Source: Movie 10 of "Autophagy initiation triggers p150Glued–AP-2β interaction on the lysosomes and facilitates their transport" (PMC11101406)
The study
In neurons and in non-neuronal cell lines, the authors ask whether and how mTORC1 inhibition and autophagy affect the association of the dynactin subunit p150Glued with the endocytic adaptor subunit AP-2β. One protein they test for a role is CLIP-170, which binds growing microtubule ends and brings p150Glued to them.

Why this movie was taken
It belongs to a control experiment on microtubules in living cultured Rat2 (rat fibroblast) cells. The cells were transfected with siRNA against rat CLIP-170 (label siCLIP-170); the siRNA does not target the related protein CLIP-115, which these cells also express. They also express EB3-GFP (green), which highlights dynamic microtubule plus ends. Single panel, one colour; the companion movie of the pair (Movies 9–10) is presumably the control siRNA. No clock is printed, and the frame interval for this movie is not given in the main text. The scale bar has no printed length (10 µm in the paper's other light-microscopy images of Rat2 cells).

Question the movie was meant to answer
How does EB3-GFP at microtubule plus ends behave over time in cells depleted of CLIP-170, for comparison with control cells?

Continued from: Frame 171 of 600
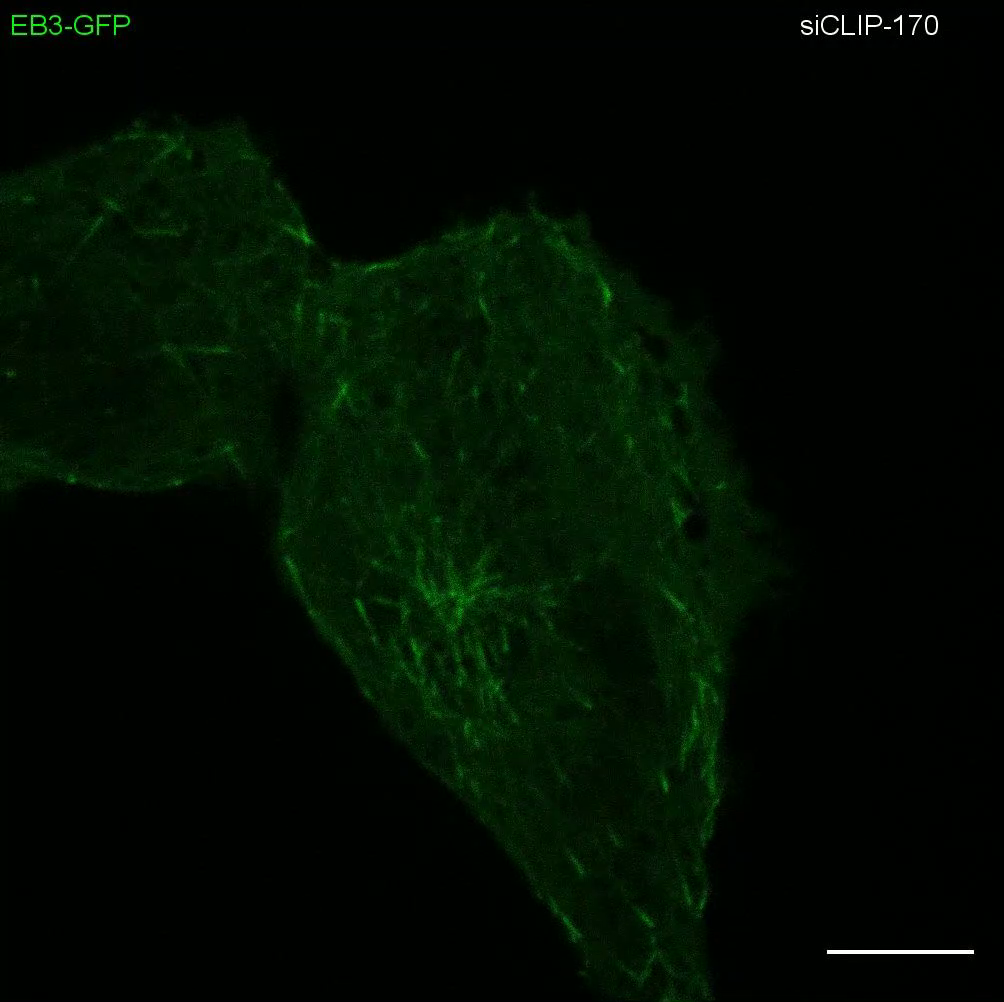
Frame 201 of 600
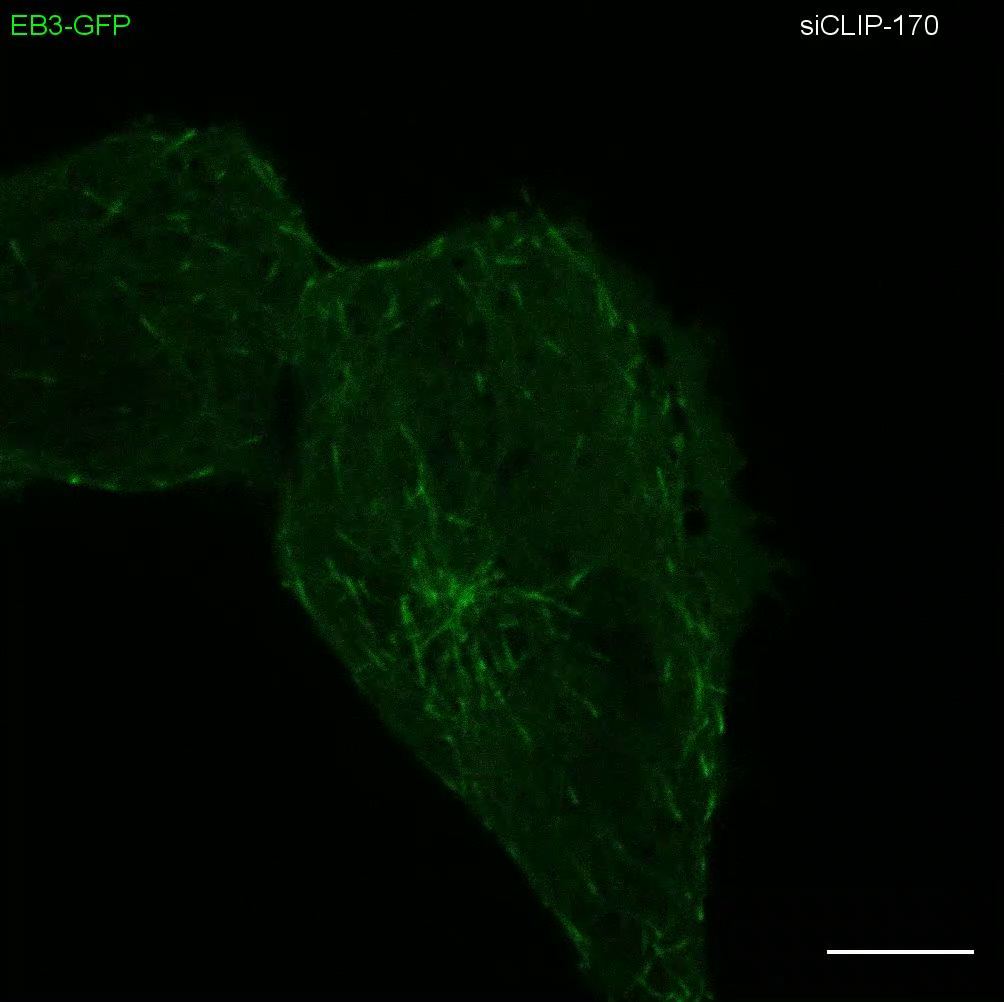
Microtubules in the siCLIP-170 cells keep renewing the array, with several tips sharing the same paths. Between the aster and the upper margin, one tip makes only about 1.5 µm of headway (if the bar is 10 µm), while new EB3 streaks from the probable centrosome line up behind it into a kinked, branched chain. Later microtubules probably grow along earlier ones, or partly overlap them. On the neighbour side of the aster, another comet advances about 2 µm, so the slower tip does not reflect a general slowdown.

At the upper far margin, EB3 stays bright near one place and lengthens into a streak. Because EB proteins usually leave paused ends, a succession of tips is more likely than one stalled tip. At the nucleus-facing arm, one streak extends outward while another appears to shift back toward the focus, possibly a tip growing inward.

In the neighbour, scattered short comets replace longer streaks. Growth continues, but these replacements cannot distinguish rescue from nucleation.

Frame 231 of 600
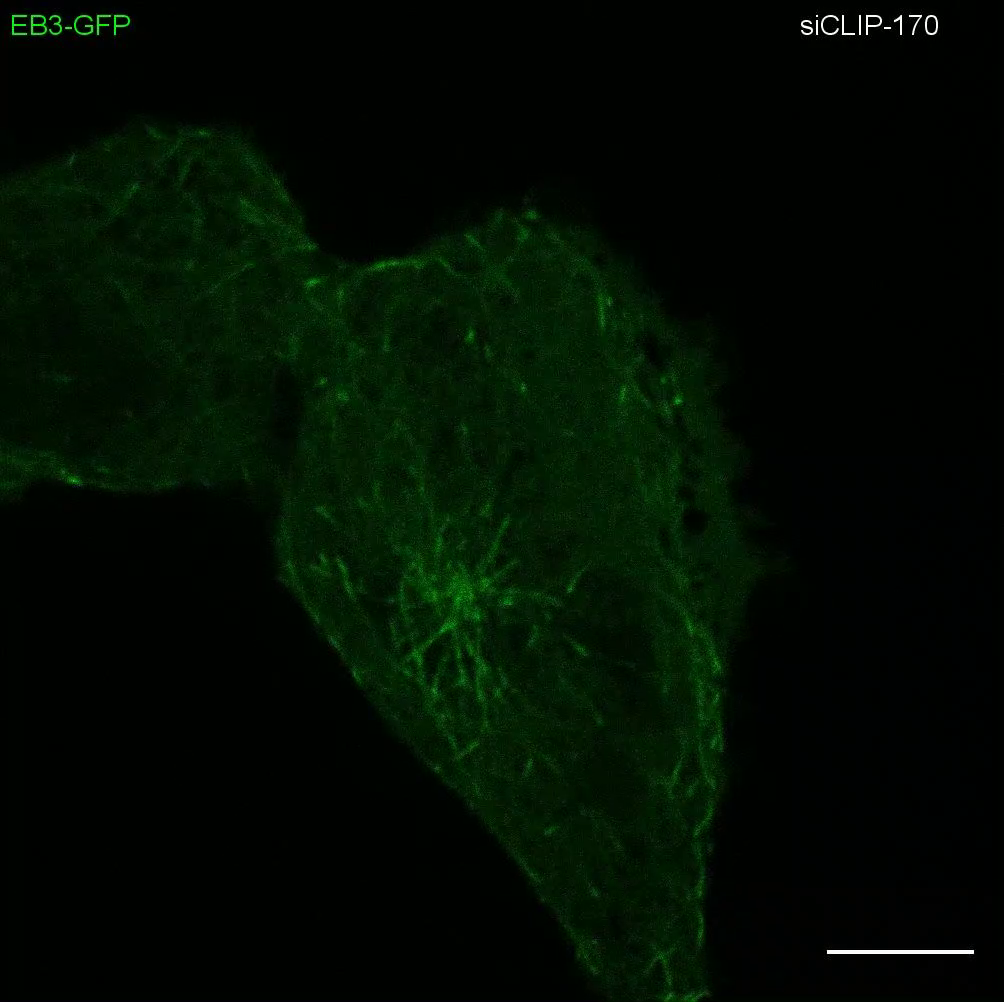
Microtubules keep growing out of the aster in these siCLIP-170 cells, but some EB3 streaks now hold their place. A new tip leaves the probable centrosome toward the upper far margin midway through the interval and advances about 1.5 µm (if the bar is 10 µm), then barely moves near the end. Meanwhile the kinked chain beside it fades to a faint line, as if its tips had moved on or lost their caps without replacement.

On the nucleus-facing side, a short streak stays almost fixed throughout, unlike a growing tip. Microtubules there may tilt over the nucleus, so that successive tips cross the focal plane at one spot; lattice-bound EB3 is the alternative. The persistent streak at the upper far margin raises the same ambiguity, so my preference for successive tips there was too firm.

EB3 also lengthens along the concave margin beside the neighbour, fitting growth guided by the edge. Tip binding continues, while fixed streaks should not be counted as growth.

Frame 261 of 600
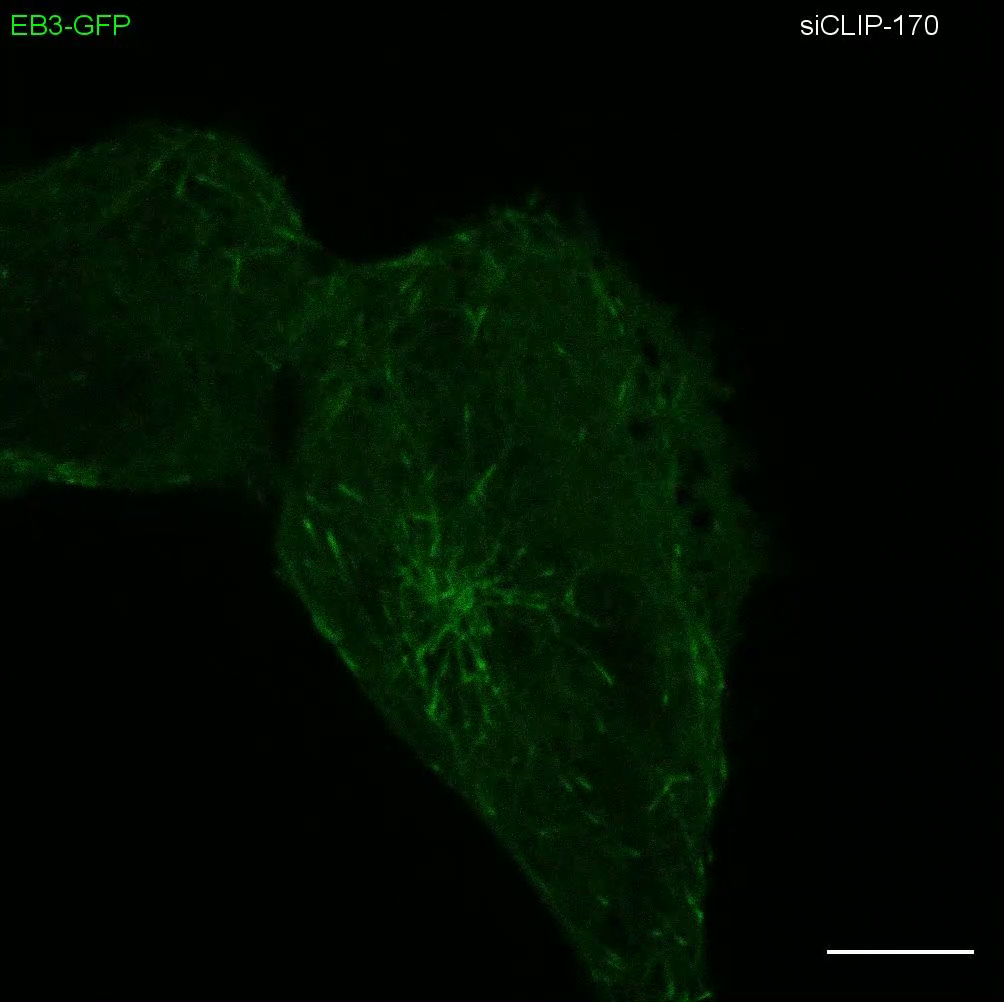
Growing microtubules in these siCLIP-170 cells are redirected where they meet obstacles or one another, and most keep their EB3 caps. The nucleus-facing streak that held its place becomes the bent end of an arm from the aster, then curves and dims along the rim of a small comet-poor, rounded region. Tips probably turn there in succession around the nucleus or an organelle, which weakens the case for stable lattice-bound EB3. Just beyond, a tip passes the region and gains about 2.5 µm toward the far margin (if the bar is 10 µm), lengthening as it goes.

Near the neighbour-side margin, two tips run side by side toward the cell contact, mostly early on, then slow. Toward the upper margin, a single comet becomes a V that barely advances, probably two microtubules diverging or crossing. EB3 along the concave edge thins out, as expected once tips there stop or move on. The aster keeps emitting tips, so the knockdown shows no progressive loss of tip binding.

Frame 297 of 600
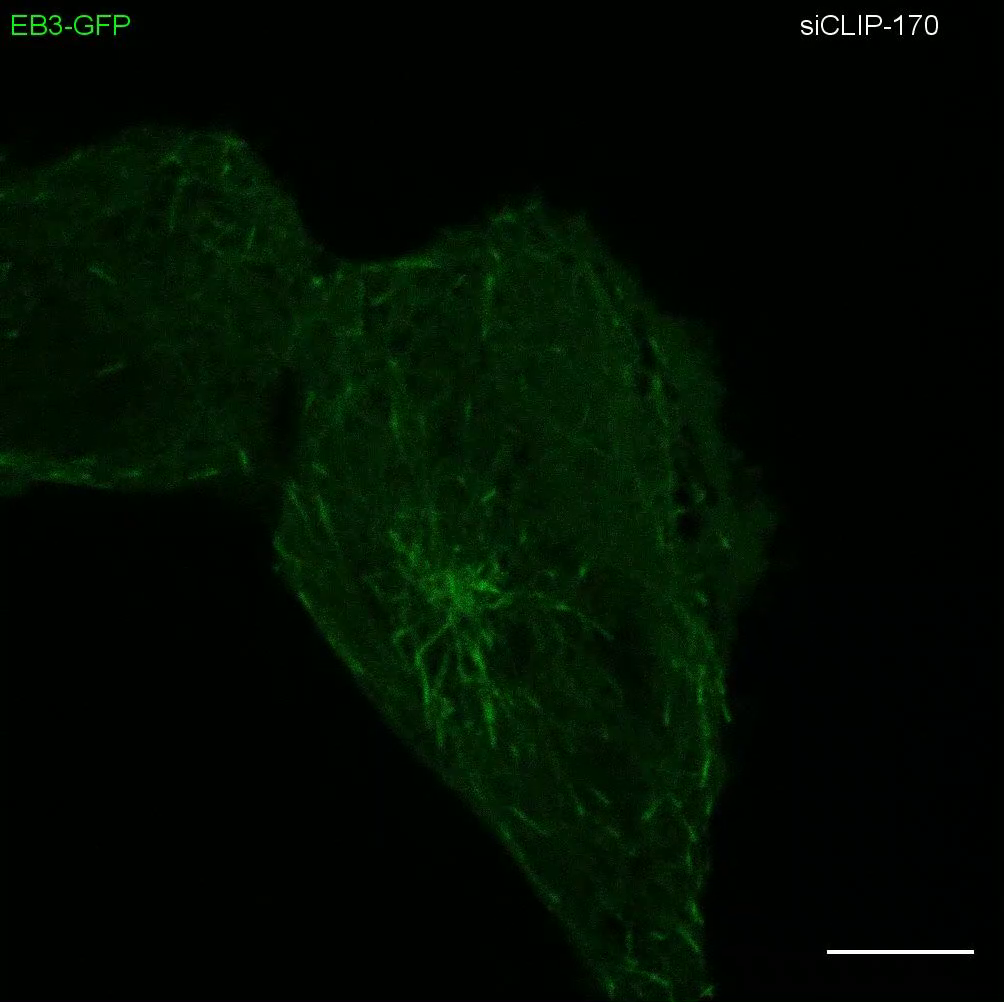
Microtubules in these siCLIP-170 cells line up into a few more continuous rays toward the taper, and the aster's shape changes along with them. On that side, short wavy streaks give way to longer, straighter rays, but their outer ends lie at most about 1 µm farther out (if the bar is 10 µm). The rays thus lengthen mainly because EB3 fills the gaps along existing paths, not because the aster reaches farther. One ray keeps the same bend for much of the interval, so successive tips probably follow one curved path, although some lattice-bound EB3 could contribute.

The nucleus-facing arm forks at its end: the branch around the comet-poor region fades while the lower one lengthens, then holds its place. The tip beyond it advances only about 1.5 µm before losing its EB3 signal, by catastrophe, pause or leaving focus.

Toward the upper margin, the V gives way to a single longer streak, fitting two microtubules that crossed or diverged. In the neighbour, EB3 along the lower margin now extends toward the cell contact, where one streak points away from the edge. EB3 tip binding persists halfway through the movie; control rates remain unknown.

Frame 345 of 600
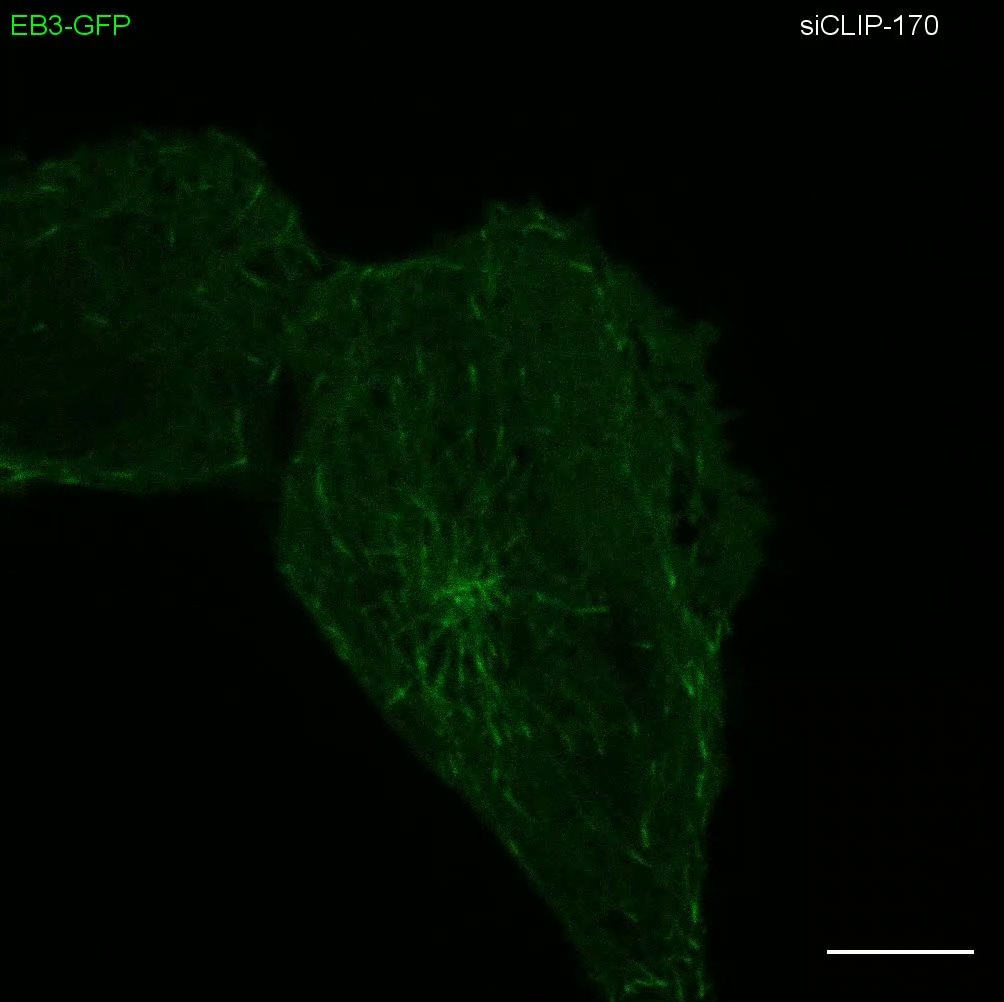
Microtubules in these siCLIP-170 cells keep the aster going by replacing its rays. The bent ray toward the taper holds its kink for over half the interval, then fades into shorter, straighter, more closely spaced spokes. Meanwhile, thin EB3 streaks become more numerous on the side facing the upper margin, making the aster more evenly radial. Loss of the bent ray probably means that tips stopped following that path, or that its microtubules depolymerised.

The nucleus-facing arm dims early, and a straighter one then extends about as far out, slowing near its end. New growth therefore replaced the held lower branch, which weakens the case for stable lattice-bound EB3 there.

In the neighbour, the streak beside the cell contact lengthens along it, fitting guided growth. One streak near the neighbour-side margin barely moves late on, so it gives no growth measure. EB3 still marks fresh tips throughout, but rescue remains untested.

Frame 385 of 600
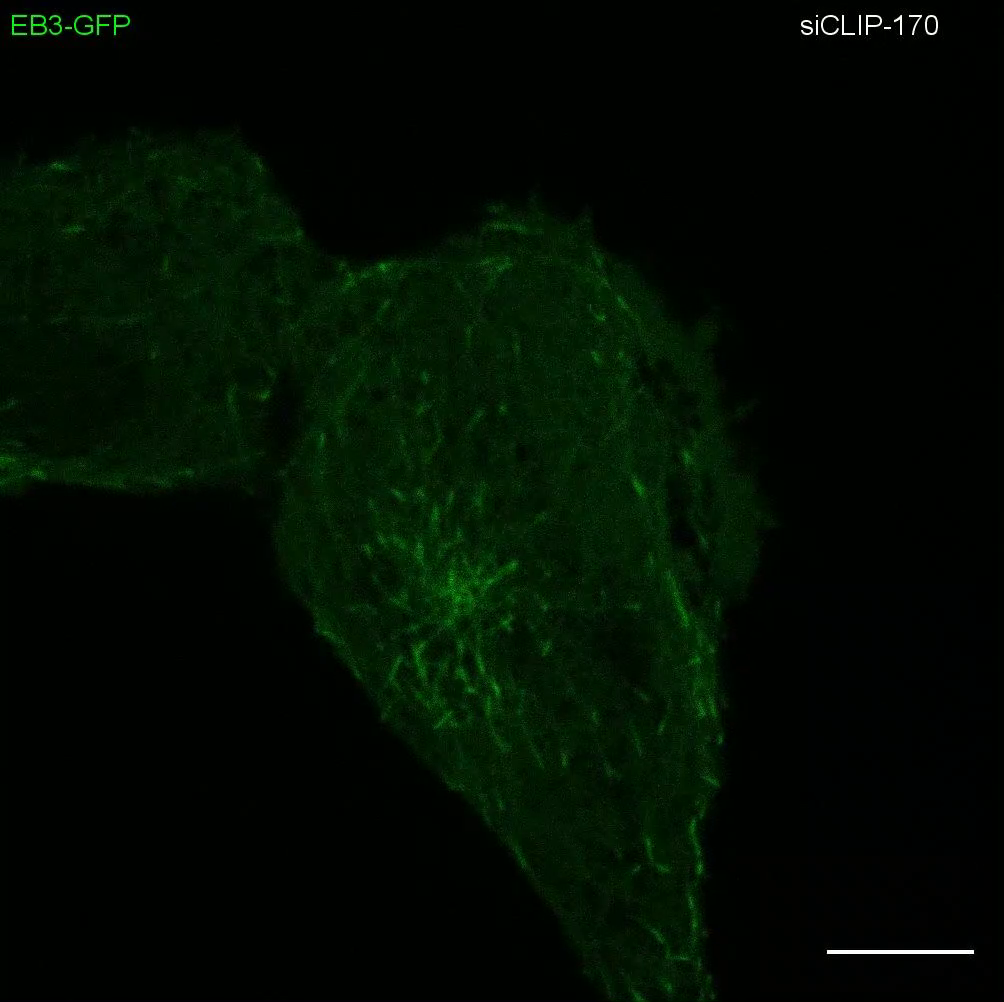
A growing microtubule, or a close group of them, runs along the far margin toward the taper in these siCLIP-170 cells. Its leading end gains about 2.5 µm (if the bar is 10 µm) without a visible stop. Its EB3 streak lengthens markedly, yet it moves no faster per frame than the comets measured earlier. Because cap length normally rises with growth speed, overlapping tips, or a microtubule now lying flat in focus, explain the longer streak better than faster polymerisation.

At the aster, taper-side streaks separate from the focus as short, outward-displaced pieces, as expected of tips leaving the probable centrosome. The nucleus-facing arm instead creeps outward and dims to almost nothing, probably as its cap weakens or its tip tilts out of focus. A bright stub beside it lengthens by only about 1 µm, so lattice-bound EB3 or slow growth remains possible there.

In the neighbour, the contact streak is replaced by shorter ones. EB3 still loads onto tips, but whether growth is slower than in control cells stays open.

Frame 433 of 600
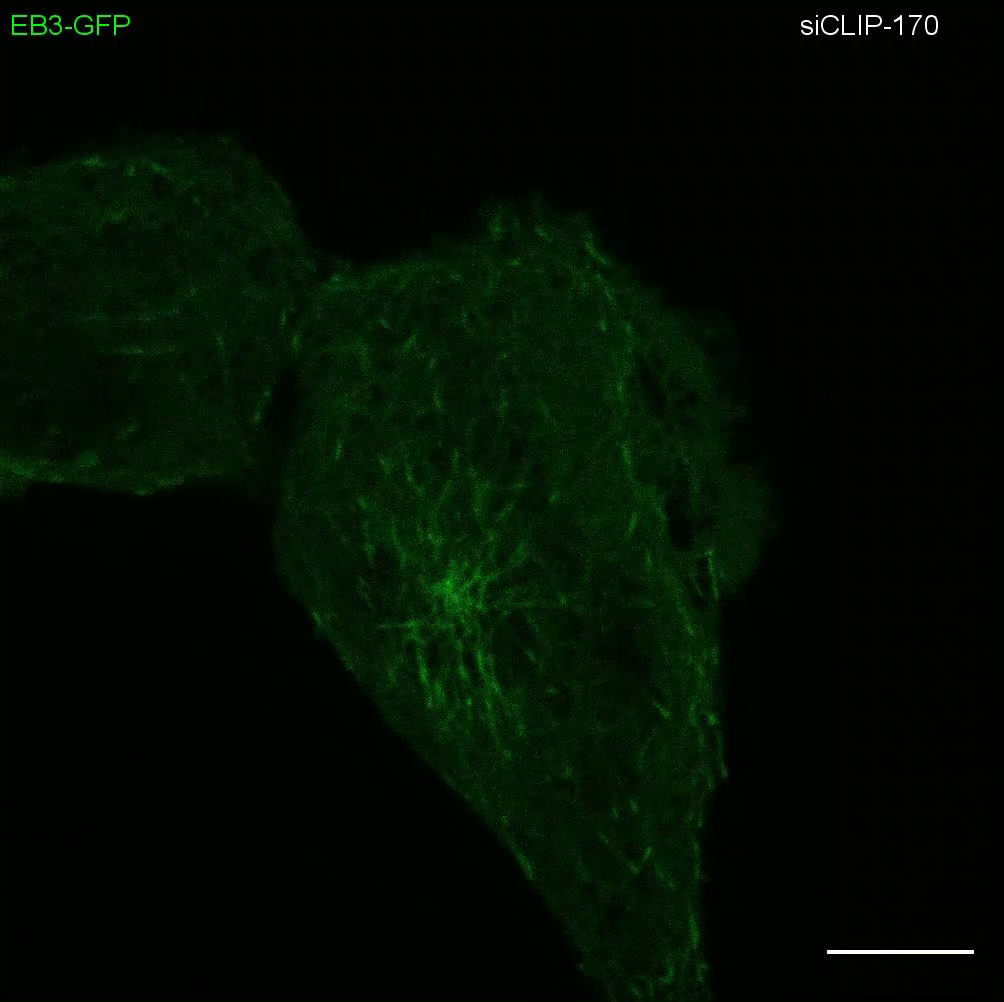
Microtubules in these siCLIP-170 cells extend the aster's array while partly reusing earlier paths. Toward the taper, irregular, wavy streaks become straighter, nearly parallel spokes by mid-interval, and toward the upper margin the rays end about 2 µm farther out (if the bar is 10 µm). A faint line from the focus toward the far margin, already present at the start, gains bright EB3 near the focus late on. Tips probably grow along an older, weakly labelled microtubule there. The stub beside it lasts most of the interval, then thins as a fainter ray reaches slightly beyond it. That fits slow or successive growth, but does not exclude lattice binding.

The long streak along the far margin dims to a faint line, as expected once its overlapping tips move on or stop. Nearby, the cell's thin rim fills out between spikes with soluble EB3 but few comets, probably through actin-driven protrusion. EB3 tip loading persists; control rates remain unknown.

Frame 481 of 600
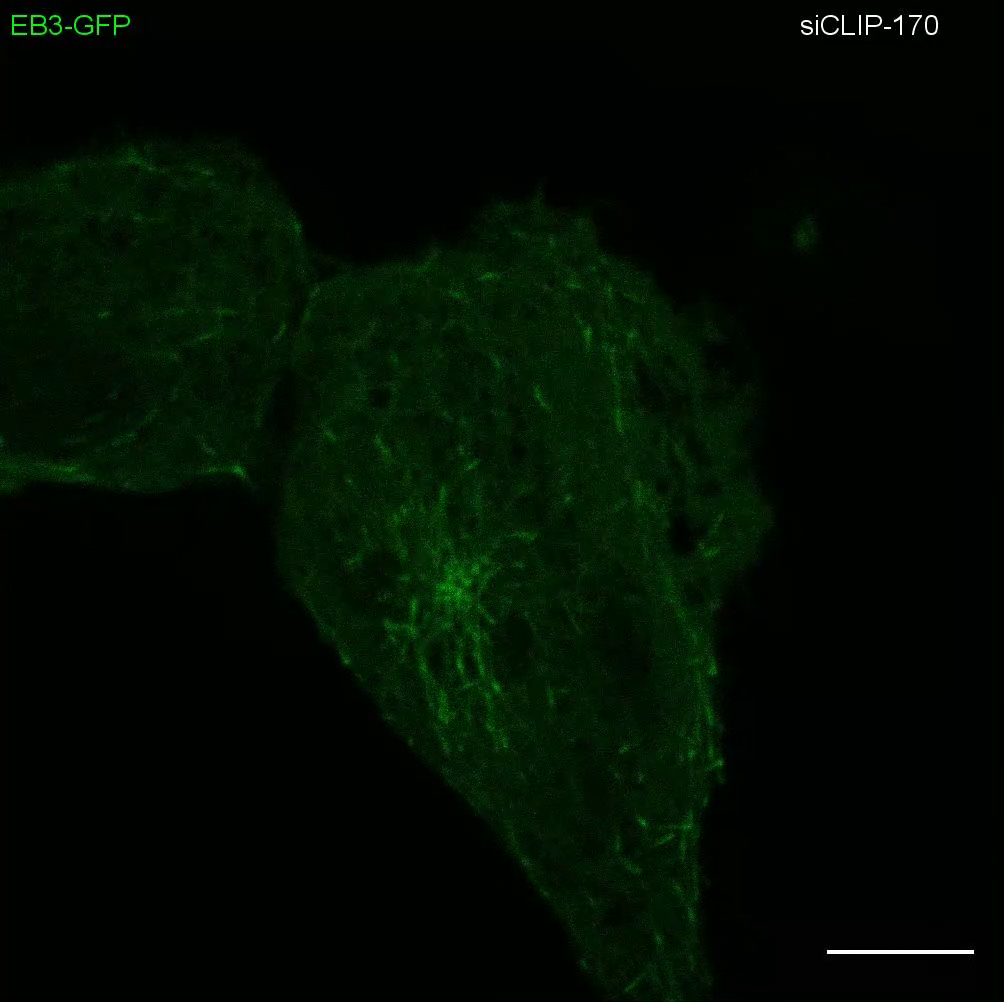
Microtubules in these siCLIP-170 cells keep remodelling the aster, and some tips now reach the cell edge and stay there. In the neighbour, EB3 brightens along the lower margin, reaches the corner beside the contact about midway through the interval, and then holds. Successive tips arriving at that corner, or one pressing slowly against the cortex, would both explain this.

The faint line from the focus toward the far margin fades by mid-interval, which argues against its being a stable track, unless it left focus. A curved arm later appears beside it. On the neighbour side of the aster, oblique streaks join a ray that had held its position, producing a branched cluster, probably of crossing microtubules rather than true branches. Taper-side spokes grow wavier.

Along the upper far margin, a long EB3 streak extends toward the taper, then slows, while a separate comet hardly moves late on. Growth is therefore uneven, but nothing indicates a general loss of EB3 binding; only the control can link such pauses to CLIP-170.

